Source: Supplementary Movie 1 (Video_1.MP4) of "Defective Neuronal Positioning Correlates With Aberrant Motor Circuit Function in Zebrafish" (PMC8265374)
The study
The authors study facial branchiomotor neurons, hindbrain motor neurons that innervate jaw and gill muscles. They compare wildtype larvae with off-limits (frizzled3a) mutants, in which these neurons do not migrate out of their birthplace, and examine jaw movement, feeding, axons, neuromuscular junctions and neuronal activity.

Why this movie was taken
It is part of the baseline series on wildtype larvae at different ages. One larva, labelled 3 dpf (days post fertilization), is seen in lateral view; by the text it is probably Tg(isl1:GFP), although the caption gives no genotype. The trunk is held in agarose and the head is free. Single brightfield panel, grey levels only; no fluorescent marker is shown. Recorded at 18 frames per second, 600 frames, played 1.65x faster. The total duration is unsure (600 frames make about 33 s; the methods say 1 min), and many frames in the file are repeats. No clock or scale bar.

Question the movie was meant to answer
What, if any, spontaneous lower jaw movement (mouth opening, called gape) does a larva show at this age?

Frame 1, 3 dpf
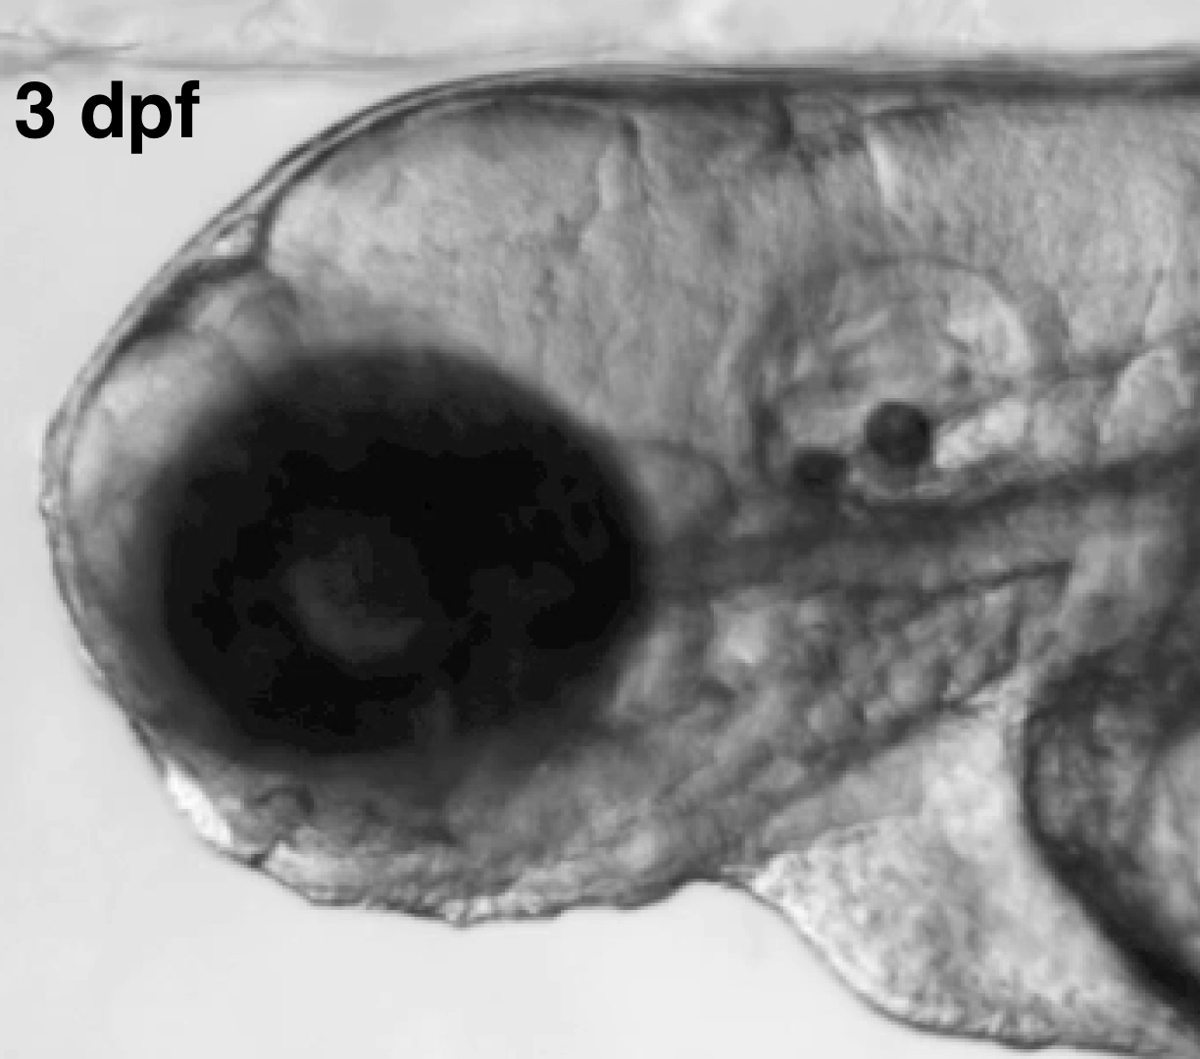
The larva's jaw is worked by a hindbrain circuit: branchiomotor neurons send axons out to the muscles of the pharyngeal arches, where acetylcholine released at neuromuscular junctions triggers contraction. In zebrafish generally, trigeminal neurons drive the mandibular muscles, including the jaw-closing adductor, while facial neurons drive hyoid muscles that help lower the jaw and pump the mouth floor. Facial neurons are born in rhombomere 4 and normally migrate caudally, mostly into rhombomere 6; they stay behind in off-limits mutants. This wildtype larva provides a baseline, asking whether the circuit spontaneously produces gapes at 3 dpf.

The neurons and axons are unlabelled here, so jaw motion must serve as an indirect readout of the whole pathway. The hindbrain lies dorsal to and beside the ear, which already holds two dense otoliths, and the arch tissue forms a packed series of cells and bars between the ear and the pericardial region, in front of the yolk. The lower jaw is still short and tucked beneath the heavily pigmented eye, and no open gape is evident at the mouth. The jaw therefore appears to be at rest, but a single frame cannot separate a silent circuit from a pause between movements, or from muscles and cartilage still too immature to move it.

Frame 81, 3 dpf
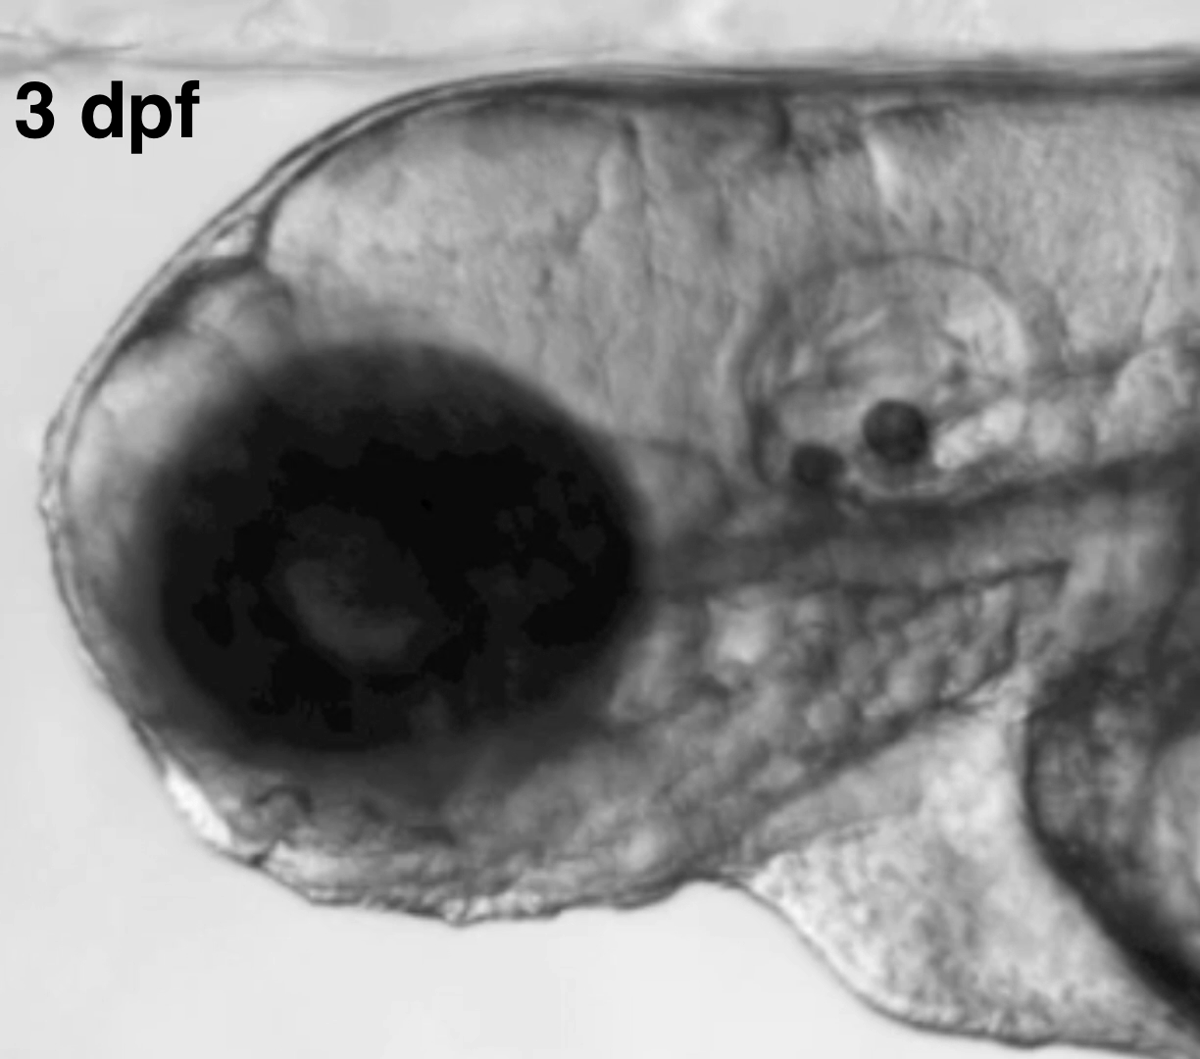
The jaw circuit produces no visible gape over this stretch, about four seconds long if the stated frame rate holds, but the larva is not still. The front of its head makes four brief excursions: the eye slips slightly ventrally and caudally, the mouth-floor folds, mouth crease and forehead skin blur, and each time the next new image shows the resting pose again. Between the second and third it rests for about a second. The interval ends just after the fourth return, so the eye's last small dorsal shift is recovery from an excursion.

The mouth stays closed throughout. Because eye and forehead move with the mouth floor while the ear hardly does, the free front of the head is probably swinging or rolling, rather than the jaw being pulled alone. Trunk contraction, fin movement or disturbance of the preparation could do this, and none is seen directly. New images come only about three times a second, so the excursions are shorter than the movie can time and a brief gape could be missed. Frequent, wide gaping is unlikely, but neural silence and immature muscle remain indistinguishable.

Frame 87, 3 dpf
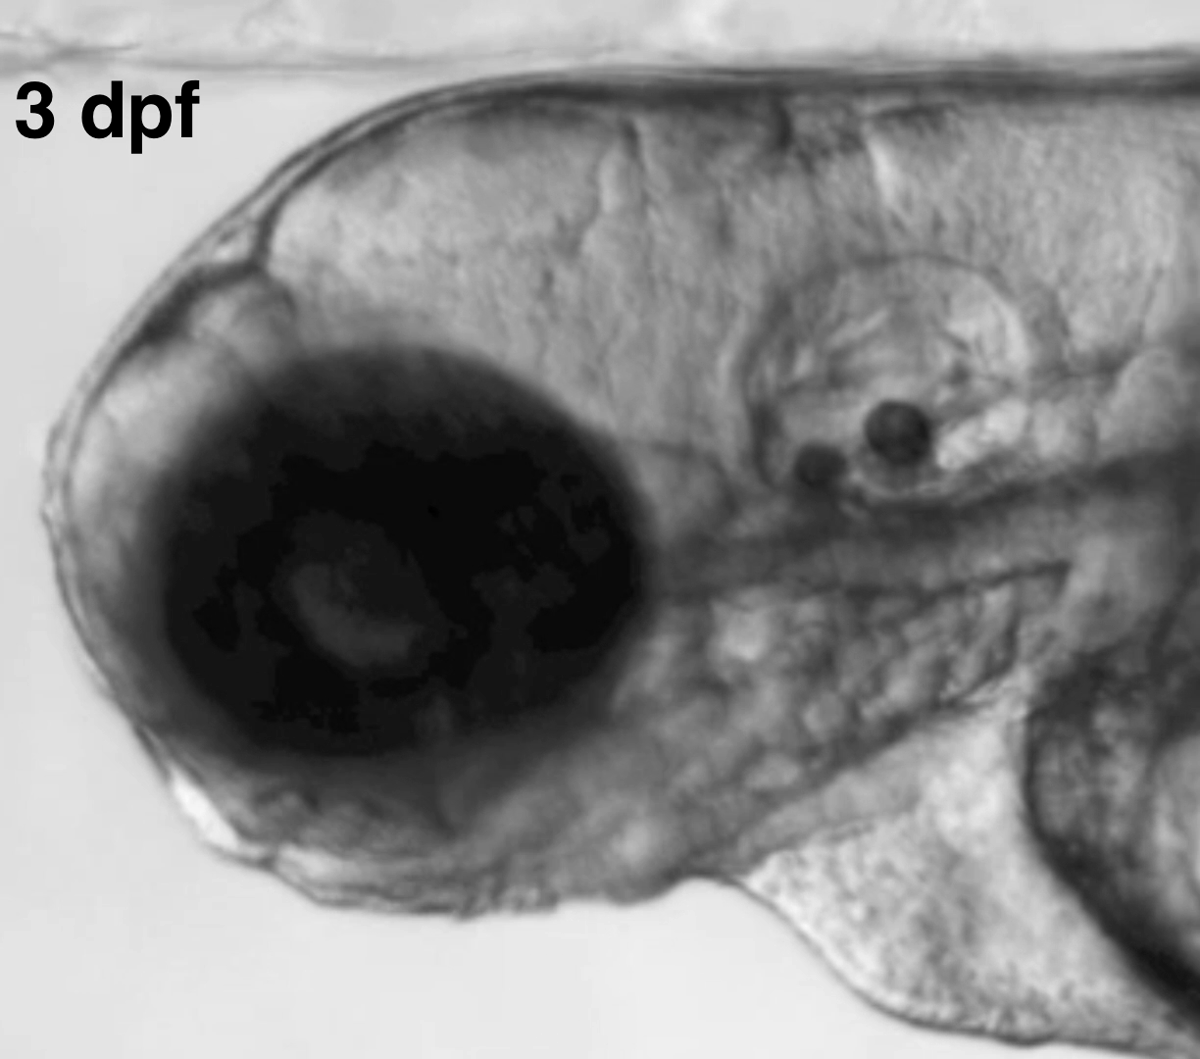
The larva makes another brief head excursion, the strongest so far, and again it is not a gape. Between two successive new images, about a third of a second apart, the eye shifts slightly ventrally and caudally by about one percent of its length. The mouth-floor folds and mouth crease blur, the forehead skin softens, and the tissue behind the ear dims. The hind part of the mouth floor lifts very slightly toward the eye instead of dropping, and no gap opens at the mouth.

Which tissue drives this is unclear. In adult zebrafish the protractor hyoideus, supplied by both trigeminal and facial nerves, mainly elevates the hyoid bars and also lowers the mandible (PMC2270811), so a weak hyoid contraction could lift the floor. However, eye, forehead and tissue behind the ear change at the same moment, which fits better with the free head swinging or rolling as the trunk or a fin moves, or with the preparation being disturbed. The blur is probably tissue leaving the focal plane. A working jaw-opening circuit remains unproven.

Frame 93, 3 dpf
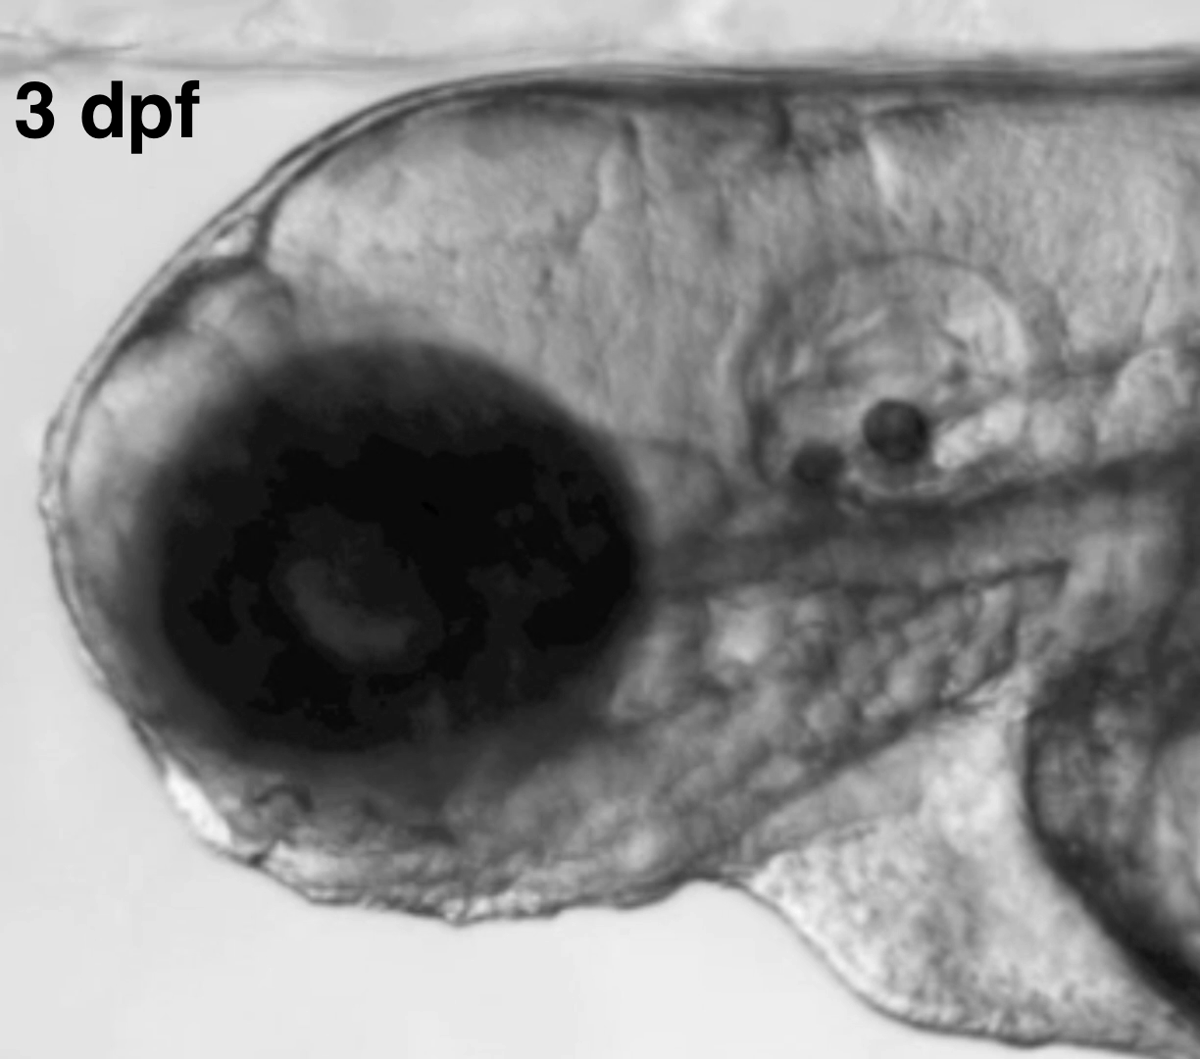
The larva returns to its resting pose, again without a gape. The displaced pose fills only one new image, so how long it was held cannot be told; it lasted less than about two thirds of a second. On the return the eye moves dorsally and rostrally, uncovering arch tissue at its caudal edge, the folds along the mouth floor and the mouth crease become crisp, and the tissue behind the ear brightens and regains its outlines. The slightly lifted hind part of the mouth floor settles back to its usual line while the mouth stays closed.

The displacement is large at the eye, forehead and mouth floor and small at the ear, so the free front of the head probably swings or rolls about a point near the ear, bringing the mouth floor back into focus. The change behind the ear suggests that the pectoral or trunk region takes part. Trunk, fin or hyoid muscle, or outside disturbance, could drive such a movement. These frames give no evidence that branchiomotor output opens the jaw.

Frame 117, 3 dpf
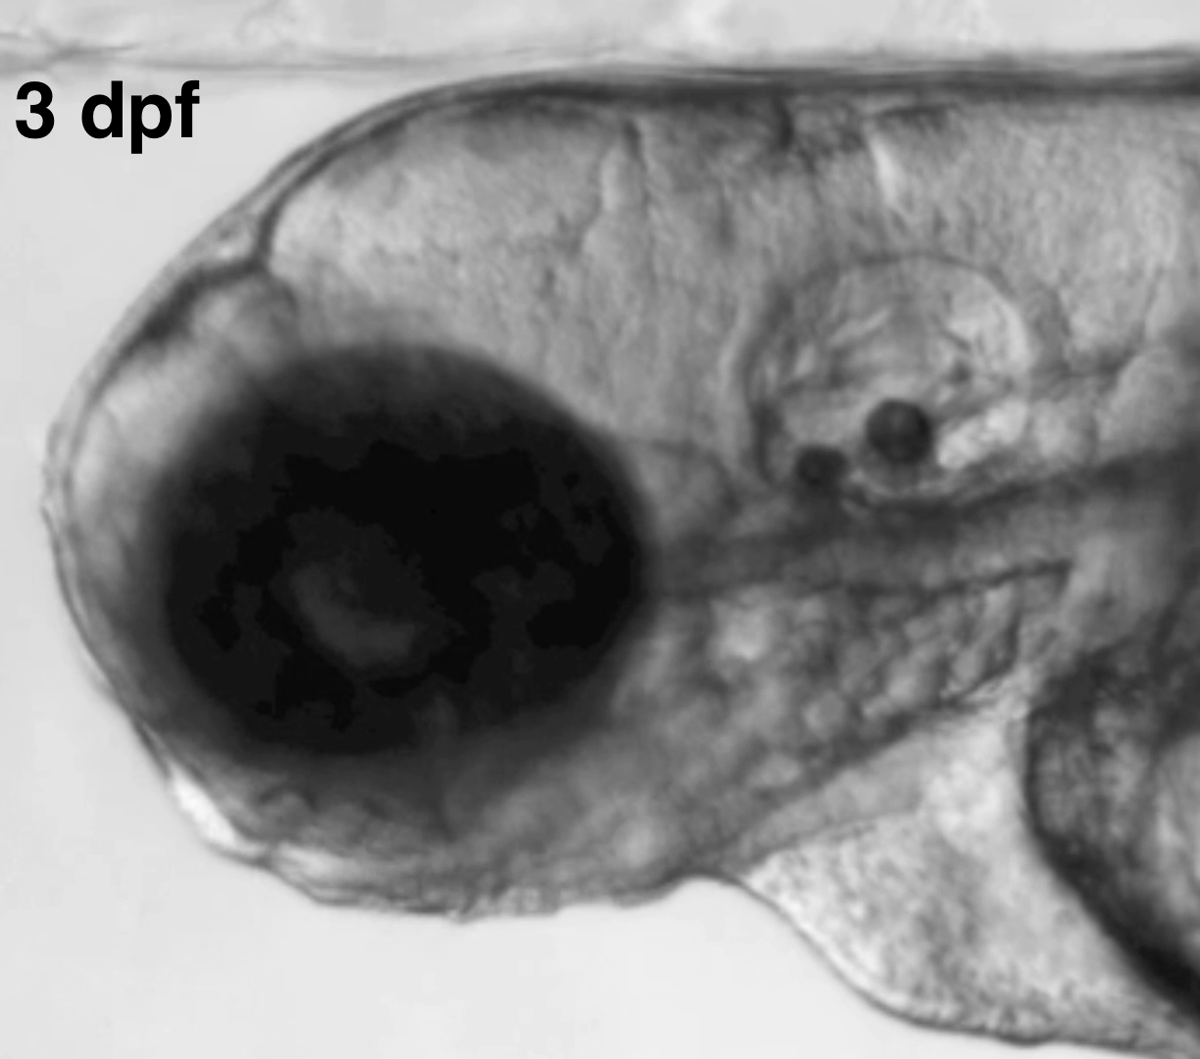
The larva makes two excursions in this interval, about 1.3 seconds long, and again does not gape. Halfway through, the mouth floor softens and the tissue behind the ear dims moderately; the next image shows the resting pose; then, at the end, a stronger excursion repeats the earlier pose. The eye slips slightly caudally and ventrally, the mouth-floor folds and mouth crease blur, and the hind part of the mouth floor lifts very slightly instead of dropping.

The otoliths keep their sharpness while forehead skin, mouth floor and tissue behind the ear lose it. That fits a swing or tilt that carries some depths of the head out of focus, better than a simple focus drift or a jaw muscle acting alone.

The repetition, with size varying from one excursion to the next, would fit intermittent muscle activity in the trunk or pectoral region, though disturbance of the preparation is possible. Branchiomotor neurons may be firing below what opens the jaw, but their output remains unshown.

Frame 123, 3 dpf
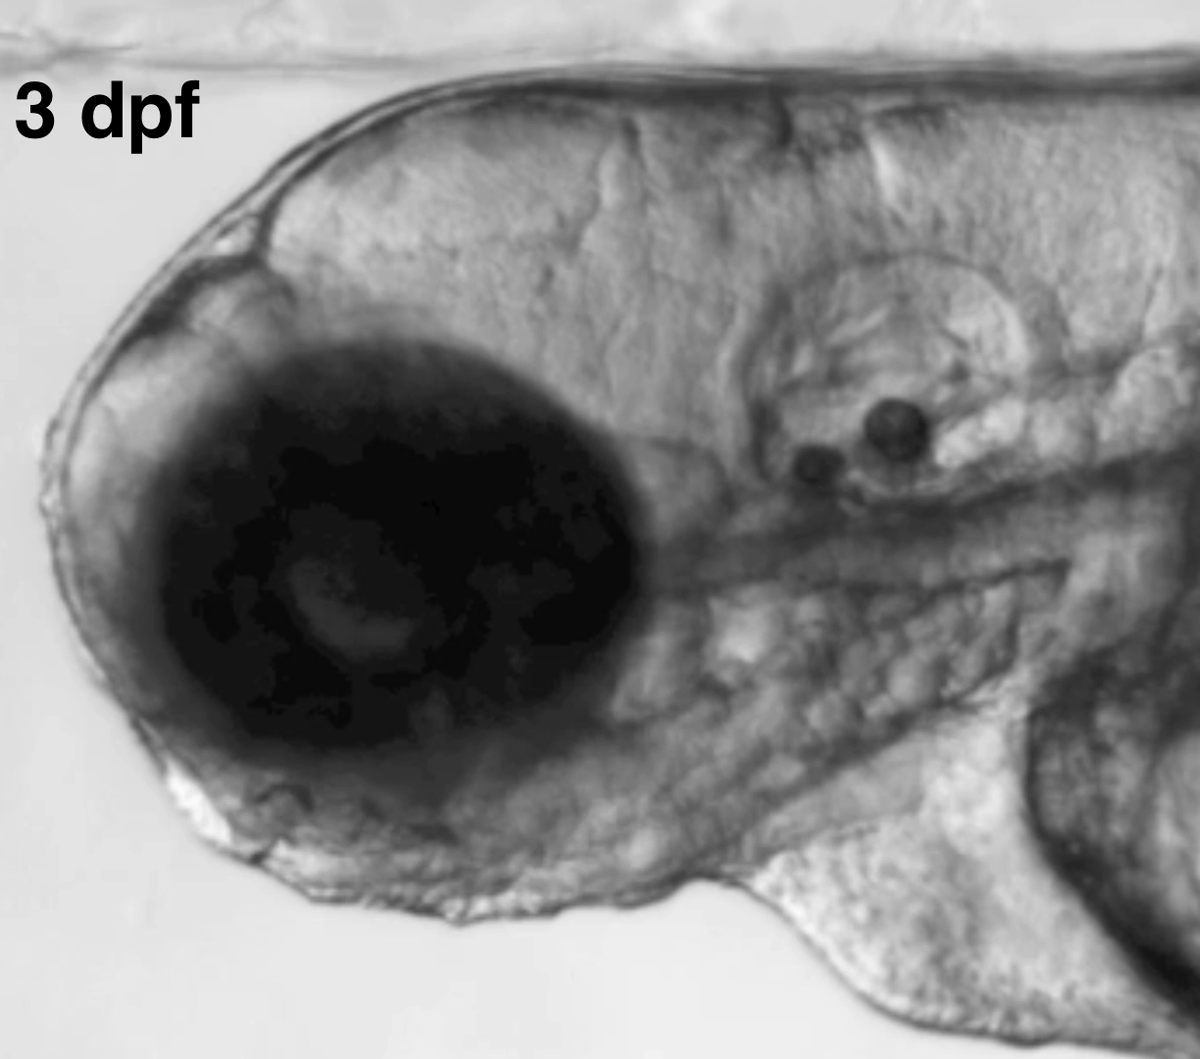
The larva returns to its resting pose, again without opening its mouth. The displaced pose is caught in a single new image, so it lasted at most a fraction of a second. The eye moves slightly dorsally and rostrally, exposing arch cells at its caudal edge, while the otoliths hardly move. The mouth-floor folds, forehead skin and cells behind the ear regain definition together, the hind part of the mouth floor settles back to its line, and the mouth cleft stays closed.

A brief contraction followed by elastic recoil against the agarose-held trunk would fit this movement out and back; outside disturbance remains possible. Because forehead, mouth floor and the tissue behind the ear recover together while the ear between them stays sharp, a uniform focus jump explains it poorly and a swing of the head in depth fits better. Either way, the sharper mouth-floor folds do not demonstrate hyoid contraction, and branchiomotor drive to the jaw remains unshown.

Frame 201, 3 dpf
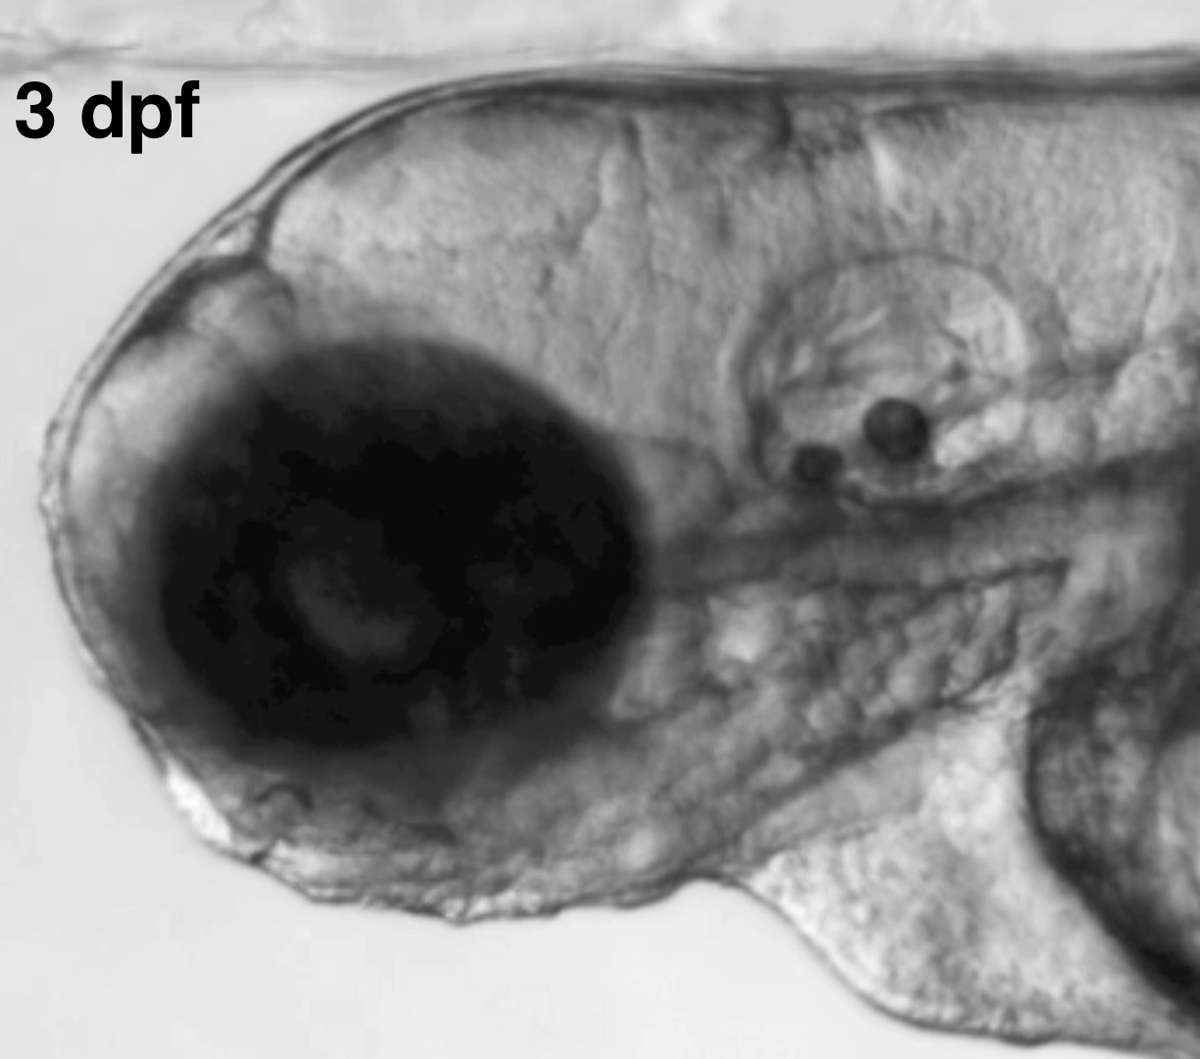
The larva makes five brief head excursions in about four seconds, still without a gape. A weak one comes early, then three stronger ones follow in close succession about two thirds of a second apart, and a moderate one comes after a short rest. Each time the eye slips slightly ventrally, the mouth-floor folds and neighbouring arch tissue blur, and the tissue behind the ear dims; each fills a single new image and the next shows the resting pose. The mouth cleft stays closed and the ventral jaw edge does not drop.

The close run makes the movement look repetitive, even roughly rhythmic, instead of a set of rare twitches. With about three new images per second its true rate and waveform cannot be read, because a faster rhythm would look slower than it is. Differences in blur may mean excursions of different strength, or the same excursion caught at different moments.

At the same time the eye's resting position creeps dorsally, a slow drift beneath the repeated movement. Muscle in the trunk, fins or mouth floor, or outside disturbance, could drive the excursions. Branchiomotor neurons could be silent, or firing too weakly to open the jaw.

